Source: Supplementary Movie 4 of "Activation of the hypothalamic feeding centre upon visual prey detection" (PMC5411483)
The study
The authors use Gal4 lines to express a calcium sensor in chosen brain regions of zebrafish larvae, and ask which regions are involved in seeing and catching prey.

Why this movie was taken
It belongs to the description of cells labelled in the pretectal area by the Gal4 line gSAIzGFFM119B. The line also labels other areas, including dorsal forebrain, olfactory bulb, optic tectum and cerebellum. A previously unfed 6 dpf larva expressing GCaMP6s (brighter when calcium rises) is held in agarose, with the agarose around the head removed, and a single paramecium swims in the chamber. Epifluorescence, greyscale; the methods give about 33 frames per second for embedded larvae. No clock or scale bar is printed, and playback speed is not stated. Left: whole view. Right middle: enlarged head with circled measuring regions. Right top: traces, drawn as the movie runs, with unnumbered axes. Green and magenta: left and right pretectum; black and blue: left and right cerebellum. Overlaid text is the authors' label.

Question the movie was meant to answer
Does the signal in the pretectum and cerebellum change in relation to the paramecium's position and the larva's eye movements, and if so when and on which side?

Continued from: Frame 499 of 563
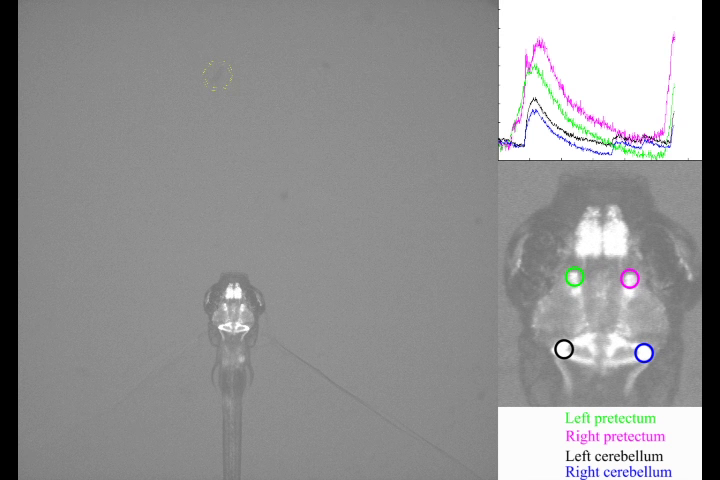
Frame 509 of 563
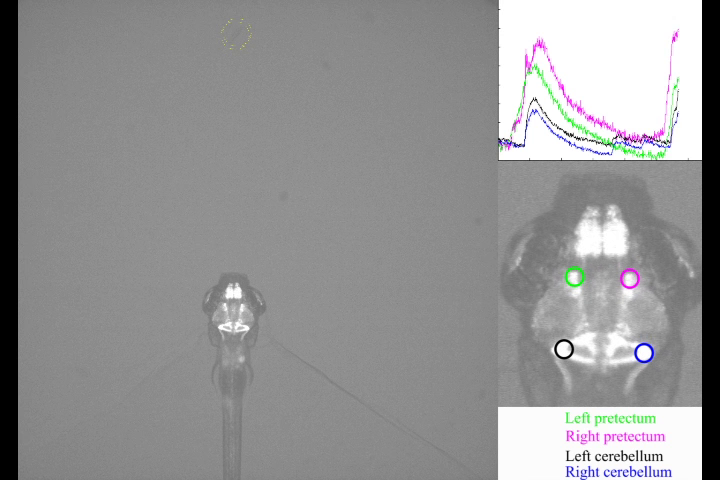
The cerebellum keeps activating as the larva's motor effort continues, while the pretectum's climb levels off. Over about 0.4 s the snout keeps shifting and the brain is pulled tailward in small repeated pulses, the last around frames 506-507, which fits continued attempts to swim. Both eyes also turn a little further inward at about frames 504-507, the right by about 4° and the left by about 2°, so convergence deepens in a second, smaller step. Both cerebellar traces rise with this, the left passing its first peak and the right reaching about its own. Each new effort or eye step may add a burst; the pulls are too small and brief to account for the whole climb.

The right pretectum holds slightly above its first peak; the left gains only a little and stays below its own. Meanwhile the paramecium swims farther ahead to within about 7° of the midline. Pretectal drive is probably no longer growing strongly as the prey recedes, although slow sensor decay could sustain the plateau even if firing has already dropped. The trunk stays straight, so no tail stroke is visible.

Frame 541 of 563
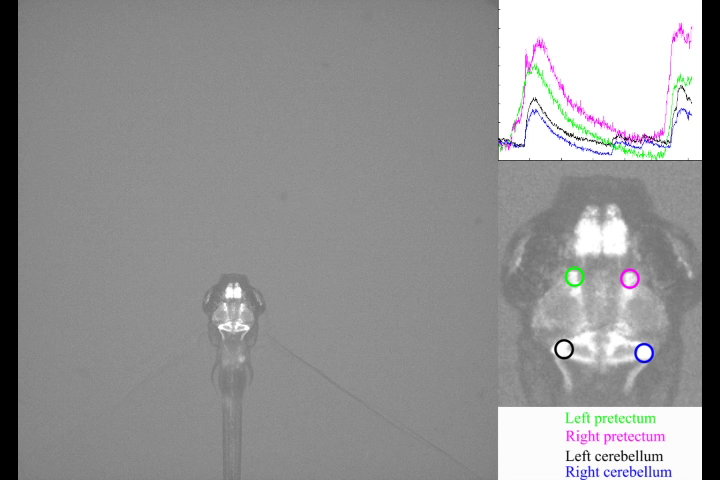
The pretectum stays strongly active for about another 1.3 s, while the cerebellum begins to wind down. The paramecium swims away straight ahead and leaves the camera's field by about frame 519, though the larva may still see it. Both pretectal traces fluctuate around a plateau instead of starting the steady fall seen after the first hunt, with the right remaining well above the left. The right dips slightly after about frame 518 and regains its level by frame 541, while the left shows no matching recovery and the brain stays still. That points to renewed firing on the right, driven by distant prey or by the ongoing hunting state; slow GCaMP6s decay could account for part of the rest.

The left cerebellum peaks above its first response, then loses roughly a quarter of its rise. The right tops out near its earlier peak and declines less. With the motor effort over, the smooth peak and fall on the left favour a calcium transient over lasting displacement.

The eyes stay converged and the trunk straight, so the hunting posture again outlasts nearby prey.

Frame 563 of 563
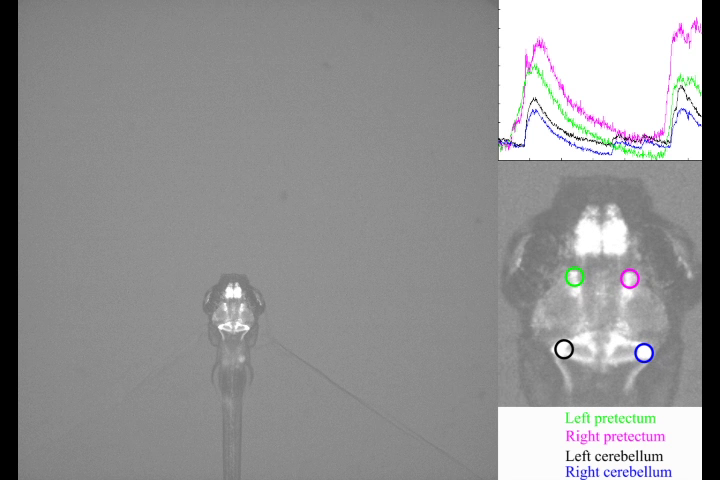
The right pretectum stays strongly active to the end of the movie, while the cerebellum winds down on both sides. Over about 0.9 s the right pretectal trace holds at or slightly above its earlier plateau, although no prey is in the camera's field. After the first hunt the same trace fell steadily at this stage, so passive GCaMP6s decay is a poor explanation and ongoing firing a better one; distant prey still seen by the larva, or the hunting state itself, could drive it. The left pretectum sags.

Both cerebellar traces fall to roughly half their peak rise, which again fits a transient following the eye turn and motor effort. The eyes remain converged and the trunk straight, so the end of this hunt is not recorded.

Across both hunts, pretectal calcium rises before convergence, with the side opposite the approaching prey leading by 0.1-0.2 s, and the cerebellum follows the eye movement and the effort that comes with it. Two hunts in one larva support this order but cannot prove that the pretectum triggers convergence.

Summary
Prey images reach the pretectum from the retina, largely crossed, and pretectal cells may help start hunting; convergence brings both eyes onto the target. The picture is held until frame 77. The movie then advances about four camera images per three frames, so each frame is about 0.04 s if the camera ran at 33 per second. The left pretectum brightened near frame 105 and the right near 110, with the paramecium ahead and about 10° right. About 1.4 s after the left rise (frames 140–141), with prey about 37° left, the left eye turned nasally by nearly 20°; the right was already turned in. Repeated tailward pulls on the brain followed (frames 142–153), probably attempted swimming, and cerebellar signal rose and decayed over seconds. As prey passed leftward, the right pretectum peaked later and higher than the left, and the caudal right tectum stayed bright. The eyes stayed converged for about 8 s, until the left swung outward near frame 350 with a small jerk. A small cerebellar rise followed, without a pretectal one. Prey returned on the left at frame 420. The right pretectum rose near frame 474, the left near 478, the left eye converged at 490–491, and the cerebellum rose with renewed effort (491–507). Right pretectal signal was still high at frame 563.

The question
The movie answers partly. Pretectal signal follows prey in the frontal field and rises before convergence: by about 1.2–1.4 s in the first hunt and 0.65 s in the second. Both sides respond, with the side opposite the prey leading by 0.1–0.2 s: left in the first, right in the second. Prey far to the left drew no clear pretectal response (frame 443), although the right tectum was starting to brighten. Cerebellar signal rises on both sides after convergence (143–161, 491–509), after the outward turn (351–371) and with a small effort without eye rotation (421–427). It therefore follows movement more than prey position. In the authors' companion recording without convergence (Supplementary Movie 5), the pretectum responded while the head stayed still and the cerebellum stayed nearly flat, apart from a small step near an eye movement. Few events in this larva, slow GCaMP6s and the jerks prevent causal conclusions.

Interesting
1. Convergence outlasts frontal prey and the pretectal peak (frames 219–349), then ends without a preceding pretectal rise. Separate, probably oculomotor, circuits may hold and release it; raised signal in the caudal right tectum suggests the larva still saw prey behind it for part of that time. The persistence is clear; the mechanism is a guess. Test: image oculomotor and abducens neurons, and remove virtual prey at set times.

2. Every clear cerebellar rise coincides with a jerk of the head, including one near frame 421 without eye rotation. Signals outlast the displacement, so they are probably calcium: motor-command copies, feedback or visual slip. Moderately sure. Test: image spontaneous saccades and swims in darkness while recording tail motor nerves, with motion correction.

3. The right front tectum brightens about a second before the right pretectum in the second hunt (frames 440–474), and the right pretectum stays high as prey recedes ahead (509–563). Pretectal cells may need frontal position or a hunting state, not just visible prey. Fairly sure of the pattern, from one larva. Test: vary virtual prey position, size and speed independently, comparing trials with and without convergence.

